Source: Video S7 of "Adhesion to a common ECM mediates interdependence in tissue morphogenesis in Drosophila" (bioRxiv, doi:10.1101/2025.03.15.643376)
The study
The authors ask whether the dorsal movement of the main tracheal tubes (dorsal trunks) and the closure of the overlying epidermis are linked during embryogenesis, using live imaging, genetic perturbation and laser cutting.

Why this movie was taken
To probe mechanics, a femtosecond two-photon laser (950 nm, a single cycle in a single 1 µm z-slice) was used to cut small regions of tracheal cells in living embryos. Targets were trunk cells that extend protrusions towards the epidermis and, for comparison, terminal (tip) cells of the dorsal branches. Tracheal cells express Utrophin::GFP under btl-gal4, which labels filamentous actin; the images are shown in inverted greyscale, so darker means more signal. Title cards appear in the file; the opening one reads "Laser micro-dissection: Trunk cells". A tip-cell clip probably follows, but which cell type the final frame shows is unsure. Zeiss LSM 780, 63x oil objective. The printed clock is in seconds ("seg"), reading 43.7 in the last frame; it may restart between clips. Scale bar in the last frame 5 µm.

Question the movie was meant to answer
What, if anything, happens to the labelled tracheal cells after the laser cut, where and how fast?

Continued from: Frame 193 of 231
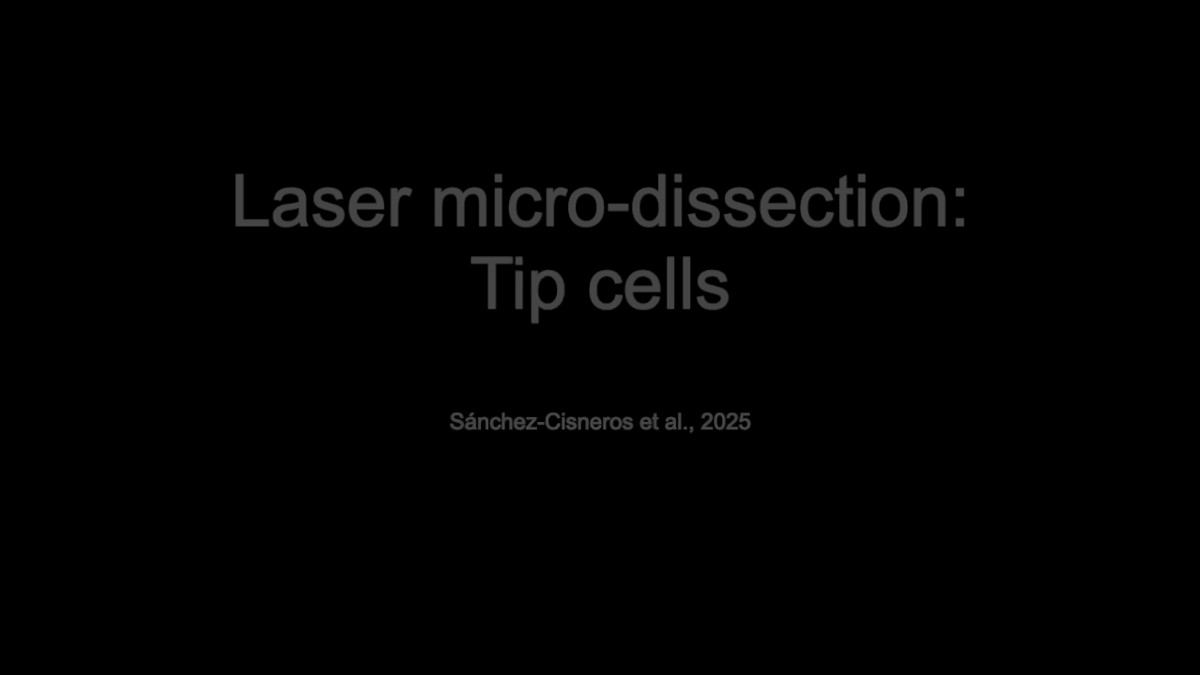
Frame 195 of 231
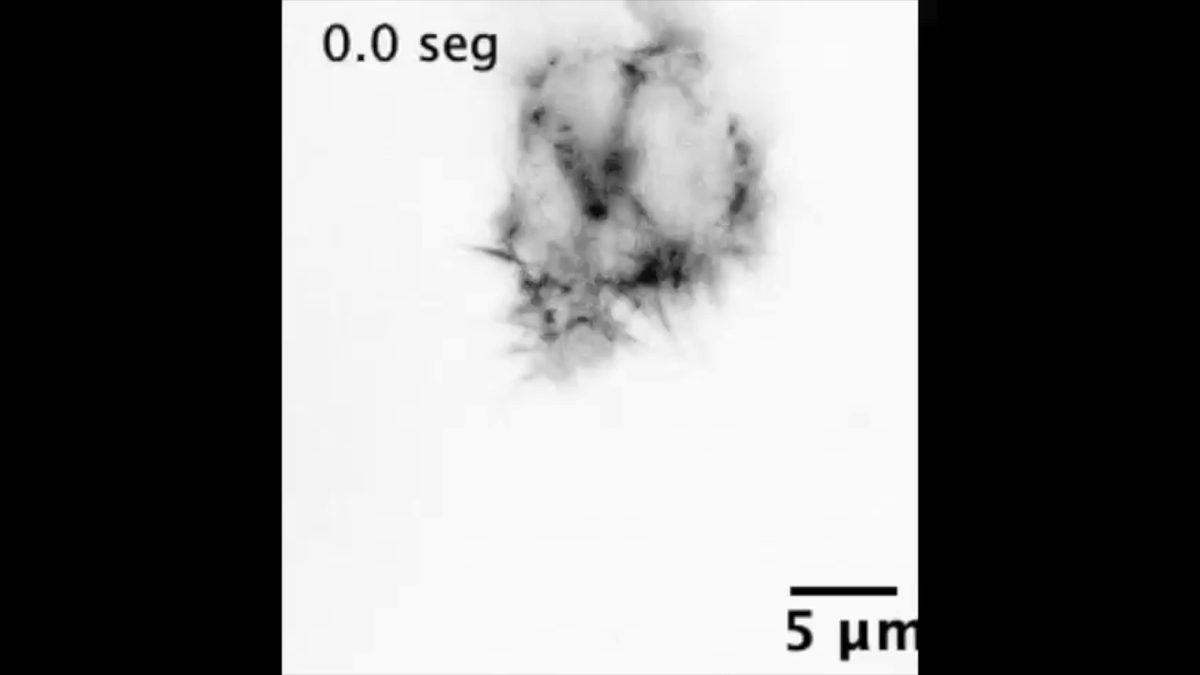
The dorsal branch tip cells come into view as a compact group, apparently in an actively exploring state. Utrophin::GFP marks thin actin spikes, up to about 2 µm long, that look like filopodia. They are concentrated along one free end, which is probably the leading front, and blurred signal at the opposite end may be the stalk leading back to the trunk. Just behind the front lies a dense actin patch, probably overlapping cortex and filopodial bases. Actin also lines the borders between two or three pale, rounded areas, which are probably nuclei or other actin-poor cell interior.

The clock has restarted at 0.0 s. As in the trunk clip, this is probably the state before the cut, since no gap or target box is visible. The group is about 13 µm across, not slender as I had supposed, so a single thin slice may leave much of it uncut. The front patch and internal borders provide landmarks for recoil.

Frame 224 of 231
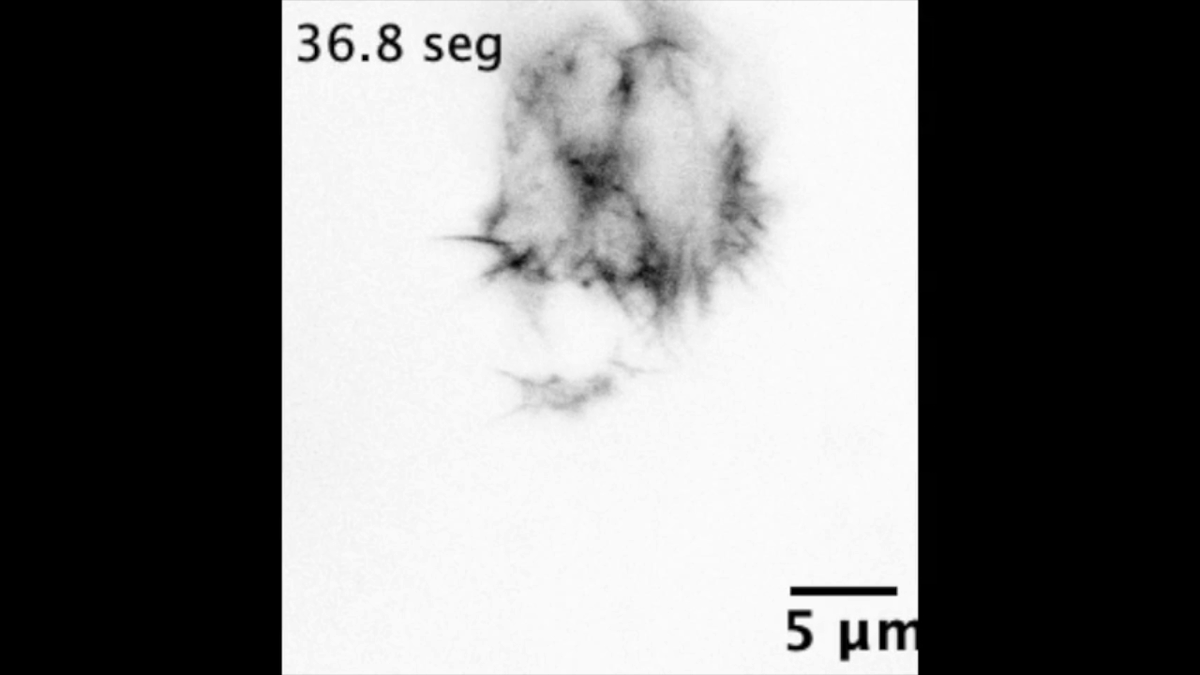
The tip cell group releases tension across its leading edge: the laser parts the front lobe from the cell bodies between 9.2 and 11.5 s, and the two sides move apart. Within that first interval the front moves out about 0.4 to 0.5 µm and the cell side retreats about 0.3 µm. The isolated actin fragment, still bearing spikes, has advanced about 0.7 µm by 13.8 s and about as far again by 36.8 s. The gap widens from about 2.7 to 4 µm, so it is more than destroyed or bleached material. The cell-side actin retreats about 0.5 µm in its middle and nearly 1 µm at one corner, while the uncut flank barely moves, so shared drift cannot explain the separation.

Early speed followed by slower widening fits viscoelastic recoil. The fragment's forward movement suggests that the front was pulled outward, probably through attachments to surrounding tissue, though its own crawling could contribute. The cut trunk cell also recoiled at once, but its tissue moved less.

The internal actin junction shifts about 0.4 µm toward the presumed stalk, mostly within a few seconds of the cut, which favours relaxation; its densest patch redistributes more slowly, by remodelling or focus change. Uncut edges keep their filopodia, and no thick actin rim forms at the wound.

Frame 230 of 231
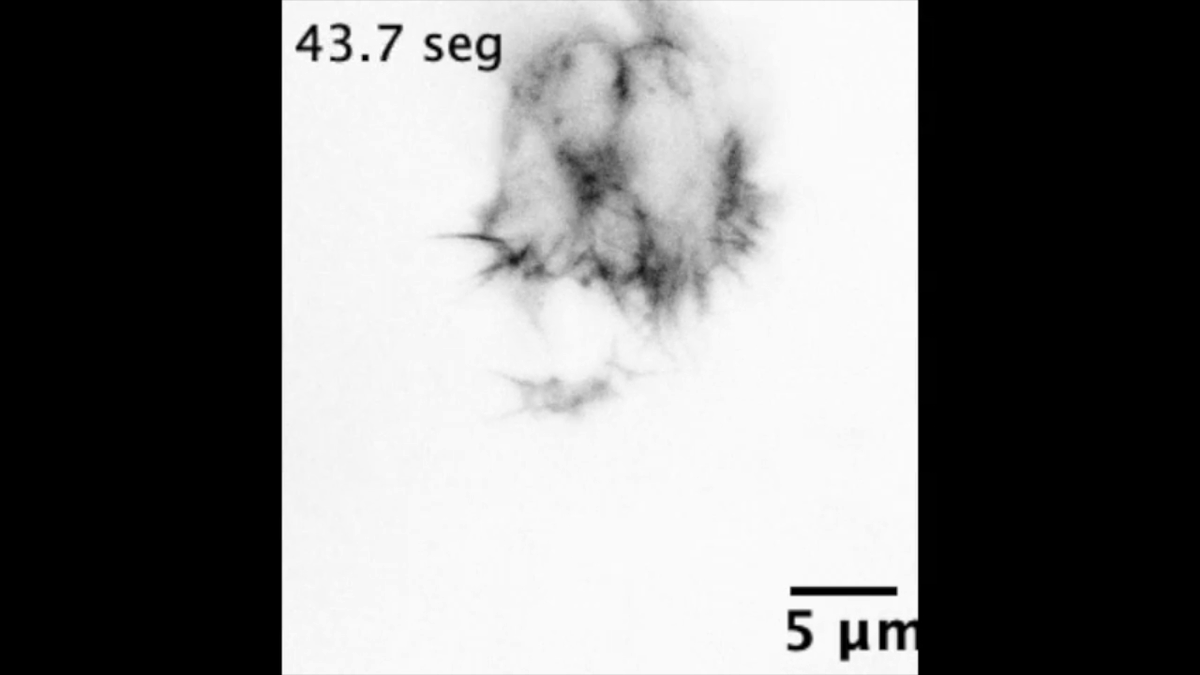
The cut tip cells have almost stopped recoiling, and the freed front now holds its new position. Between 36.8 and 43.7 s the actin fragment shifts by no more than about 0.2 µm, and the gap stays near 4 µm. This plateau favours released tension that has largely relaxed over the fragment crawling steadily away. The fragment keeps its spiky outline without collapsing or rounding up, so its spikes are probably still anchored to surrounding tissue.

The cell-side edge neither closes the gap nor builds a thick actin rim, though this is early for repair. The long filopodium beside the cut moves by only about 0.1 µm, in step with its base, so it neither grows nor retracts clearly here.

Across both clips, cutting separated an outer actin fragment from its cell and the tissue recoiled. The tip cells moved faster at first and parted cleanly, while the trunk cell jerked slightly and parted slowly. That is consistent with tension in both and perhaps more at the branch front, but one cut of each kind, of different geometry and drag, cannot rank them.

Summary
The dorsal trunk is an actin-lined epithelial tube. Its branches are led dorsally by tip cells, which in earlier work are proposed to pull on the stalk cells behind them (PMC7729023). Utrophin::GFP shows filamentous actin, so the cuts test whether trunk projections and branch fronts carry tension.

A trunk cell between two probable branch bases bore short actin projections until 9.2 s; they were gone by 11.5 s. In that interval nearby tissue jerked about 0.1 to 0.2 µm toward the trunk. One projection tip survived outside the cut, and its gap from the withdrawing cortex grew from about 1.2 to 3.4 µm by 87.4 s, ever less tightly linked to the cell. The edge stayed pale without a dense actin rim. Deeper boundaries changed, probably partly through depth drift, and uncut neighbours kept remodelling their actin.

In the second clip, with a restarted clock, the tip cells bore filopodia at their front. The laser separated a front lobe between 9.2 and 11.5 s. The gap widened from about 2.7 µm at 13.8 s to 4 µm by 36.8 s, then nearly stopped by 43.7 s, as expected of viscoelastic tension release.

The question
Both cut cells recoil. In the tip cells, the front moves out about 0.4 to 0.5 µm and the cell side retreats about 0.3 µm within the first 2.3 s interval, and the parting slows over the next 25 s (frames 195, 224 and 230). This suggests that the front was under tension and attached to its surroundings.

In the trunk cell, tissue below the cut moves about twice as much in the interval containing the cut as before it, toward the trunk. The two cortical sides then part by about 0.9 µm by 34.5 s and 1.7 µm by 87.4 s, slowing with time (frames 61, 90, 119 and 134). This is consistent with projections under tension. The first jerk is small and partly reverses, and the slow parting is mixed with fading and depth drift, so the trunk evidence is weaker. One cut per type and different drag cannot rank the tensions. The epidermis is unlabelled, so the movie does not show what the projections were attached to.

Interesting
1. The severed tip fragment keeps its spikes for about 30 s. Its actin may stay anchored to surrounding tissue without the cell body. I am fairly sure of the persistence but unsure of anchorage. Label membrane and matrix, image in depth, and repeat the cut with integrin reduced in tracheal cells.

2. The thin actin strand outside the cut trunk edge can be followed back to a projection tip present before the cut. It moves about 1.3 µm dorsally by 87.4 s, farther than the uncut trunk, and sharpens rather than fading. It may be carried by tissue it still adheres to. I am fairly confident of its origin, less so of the anchorage. Epidermal and matrix markers, with z-stacks before and after cutting, would test this.

3. The actin junction inside the tip cell group shifts about 0.4 µm toward the presumed stalk, mostly within a few seconds of the cut. Tension may reach through the group to its internal borders. Confidence is moderate. Track junctions in depth with a myosin marker, using sham exposures and cuts after myosin inhibition.

